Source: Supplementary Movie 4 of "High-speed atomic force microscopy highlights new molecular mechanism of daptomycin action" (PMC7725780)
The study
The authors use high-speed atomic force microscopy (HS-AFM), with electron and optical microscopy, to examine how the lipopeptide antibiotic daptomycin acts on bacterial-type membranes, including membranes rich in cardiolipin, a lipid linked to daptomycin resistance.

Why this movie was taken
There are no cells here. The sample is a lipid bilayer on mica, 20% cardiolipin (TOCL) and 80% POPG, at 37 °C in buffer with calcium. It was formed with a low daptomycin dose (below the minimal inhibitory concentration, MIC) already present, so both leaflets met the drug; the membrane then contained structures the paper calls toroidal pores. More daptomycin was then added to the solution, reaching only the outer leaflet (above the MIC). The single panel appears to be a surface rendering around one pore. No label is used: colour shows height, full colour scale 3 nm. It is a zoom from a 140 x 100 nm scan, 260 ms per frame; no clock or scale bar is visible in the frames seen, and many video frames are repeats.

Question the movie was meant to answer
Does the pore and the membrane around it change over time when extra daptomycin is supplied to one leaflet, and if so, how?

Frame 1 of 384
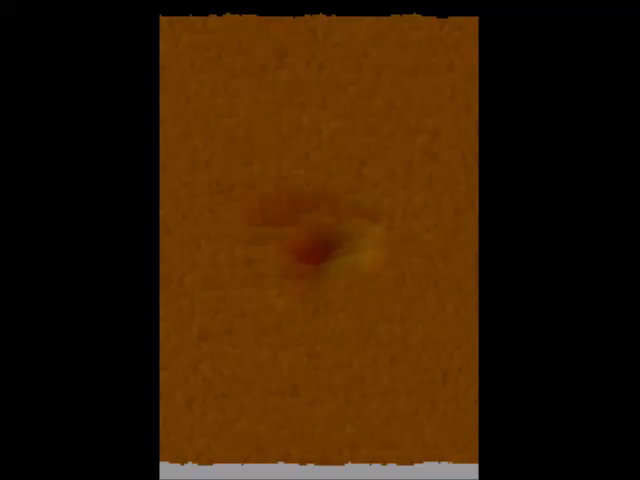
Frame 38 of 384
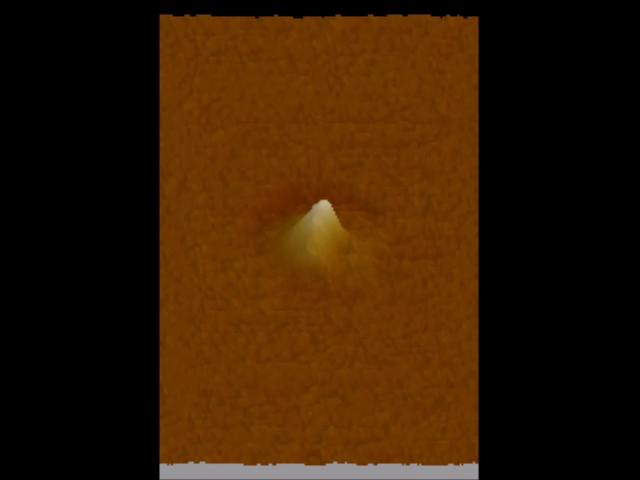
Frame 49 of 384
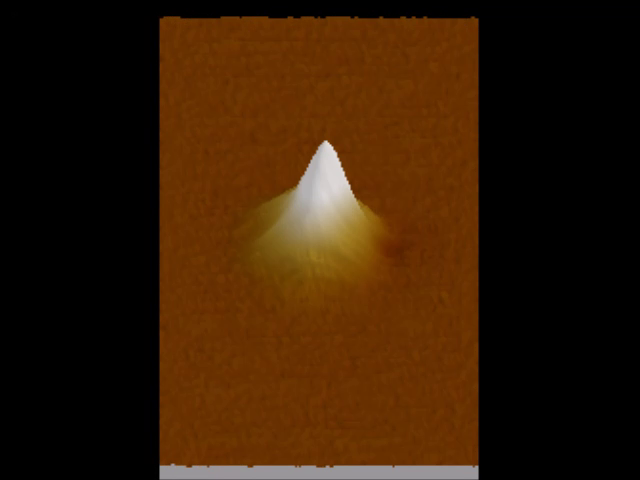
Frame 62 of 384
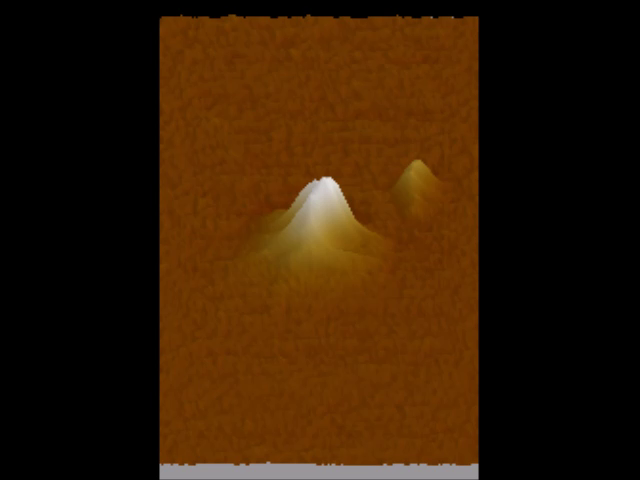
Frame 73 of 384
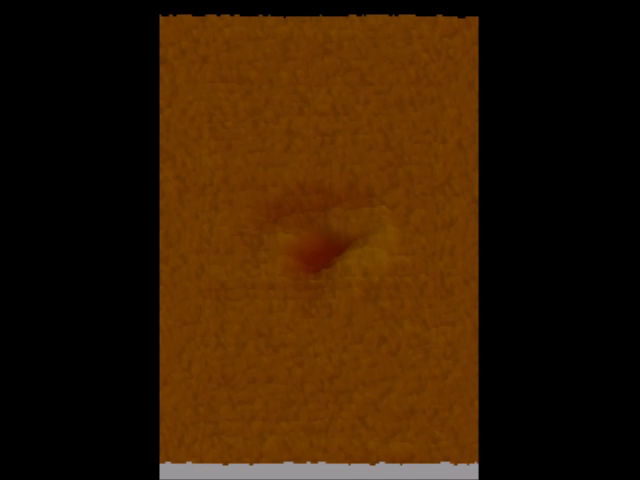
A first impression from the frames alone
The protrusion loses its summit while its footprint stays almost unchanged, then disappears within one scan. Seen: between the 1.04 s and 1.30 s scans the peak drops by about a third and becomes blunt and double-ridged, but the skirt keeps nearly the same width and front edge. In the next scan everything is gone. Inference: a fluid bulge relaxing into the bilayer would be expected to lower and spread, or to shrink at its base as well. Loss from the top over a fixed base fits a fragment detaching from the summit, or a stiff cluster being broken, better than gradual relaxation. The base also seems to be a more stable body than the summit, perhaps an anchored drug–lipid assembly capped by weakly held material. Caveats: the height scale is saturated, tip shape broadens the flanks, and there are only two scans of the tall state. The earlier notes did not use the footprint to separate detachment from relaxation.

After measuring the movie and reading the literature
Drug-pore mound narrows throughout, not just its tip
In the one event filmed, the mound of material over a daptomycin pore became narrower at every measurable height above an almost unchanged base, so it did not lose only its tip before vanishing by the next scan.

What could not be tested comes first. No raw heights, trace-retrace pair or force series is available, so why the mound goes cannot be decided. The evidence is one event with two tall scans; the movie is eight scans, looped.

In a pore in a cardiolipin-containing bilayer, after extra daptomycin, a mound grows, peaks at 1.04 s, is lower at 1.30 s and is gone at 1.56 s. The first reader saw the summit fall while the footprint stayed, and inferred that a piece came off the top of a stable base.

The footprint part holds only at the very foot: 152 then 147 px, a change inside the scatter of faint contours in quiet scans. Every higher contour tested shrinks: 129 to 107, 107 to 76, 87 to 58, 62 to 39 px, on both sides and at the front. Taking the background from the mound's own rows changes little.

Removing only the top should leave lower flanks alone; that misses the measured widths by 21-25 px. Lowering the image rigidly by the full apex drop, as a purely tip-shaped peak should, misses by 28-47 px. Best-fit scaling of height, near 0.7, over the same foot misses by 3.8-10.0 px. Synthetic mounds of the three kinds were told apart.

One result limits this. Lowering by a free 9-16 px fits almost as well, 5.7-10.7 px. Since the apex falls 36 px, that form would need extra loss at the summit, where colour is saturated. So the flanks went down with the summit, but one uniform scaling is not established, and summit loss on top of it remains possible.

The argument against relaxation fails either way: a deformable body pinned at a rim also keeps its foot while sinking (inference). Nor is relaxation shown. Ejection, re-insertion and tip disturbance all remain. The satellite holds about a tenth of the lost volume by a crude estimate, so it cannot alone account for the loss, though other material could have left unseen.

The source paper already reports growth to the pore's diameter and loss by ejection or re-insertion, prints these scans in Fig. 7d, and in Fig. 7e shows sudden and gradual declines. Fig. 8 draws ejection. What is added is a contour comparison in one event. The other three movies have no cardiolipin and cannot test it.

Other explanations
1. Summit-only detachment over an intact base (first reader). For: a satellite appears at 1.30 s. Against: lower contours should not move, yet they do (RMS 20.6-24.7 px); satellite about a tenth of the lost volume (crude; other material may have left unseen). About 7%.

2. Body lowering plus separate extra summit loss. For: free lowering by 9-16 px fits 5.7-10.7 px, leaving 20 px or more of apex drop unexplained. Against: scaling fits somewhat better and needs one factor. Not excluded; about 30%. It keeps part of the first reader's idea.

3. Footprint set by tip shape alone. For: tips do not fit the pores; a 9 nm base is within tip broadening. Against: full rigid lowering is the worst model (28-47 px). Broadening surely contributes; sole cause about 10%.

4. Change or tip disturbance during the scan. About 1.4 ms per line means the mound is crossed in tens of ms (inference). For: uneven shoulders, tapping contact. Against: no hard line break seen. Not excluded; about 20%, overlapping with the others.

5. Rendering or flattening artefact. The scan-4 background offset is real (G/R 0.467 against 0.501-0.513 in scans 0-3), but beside the mound it matches far rows within about 0.01 and the ranking holds. About 3%.

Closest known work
Nearest, PMC7725780 (opened): the same event and Fig. 7d scans, with ejection or re-insertion already argued. Left as new: only the contour-width comparison, which bears on summit-only loss and does not settle the fate of the material.
PMC8226217 (opened, passages): daptomycin raises shedding of PG, lysyl-PG and cardiolipin from S. aureus; same theme, but bulk lipidomics and no single pore.
PMC7168178 (opened, passages): review citing Chen et al. 2014 'lipid extracting effect'; no comparable AFM passage returned.
PMC8465339 and PMC10672887 (search entries, not opened): AFM of peptide effects on supported bilayers; openings do not mention pore-centred mounds.

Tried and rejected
Later cycles as repeats: looped copies. Summit truncation alone and full rigid lowering: rejected by contour fits with synthetic controls. Sideways shrink at constant ratio: 12.0-12.2 px, poorer than scaling. Free lowering: NOT rejected. Collapse as the reverse of growth: scaling scan 4 to scan 3 fits at 13-24 px. Native pixel size from noise texture: no clear peak. Absolute heights: not attempted, summit saturated. Six literature searches gave no closer result than the source paper.

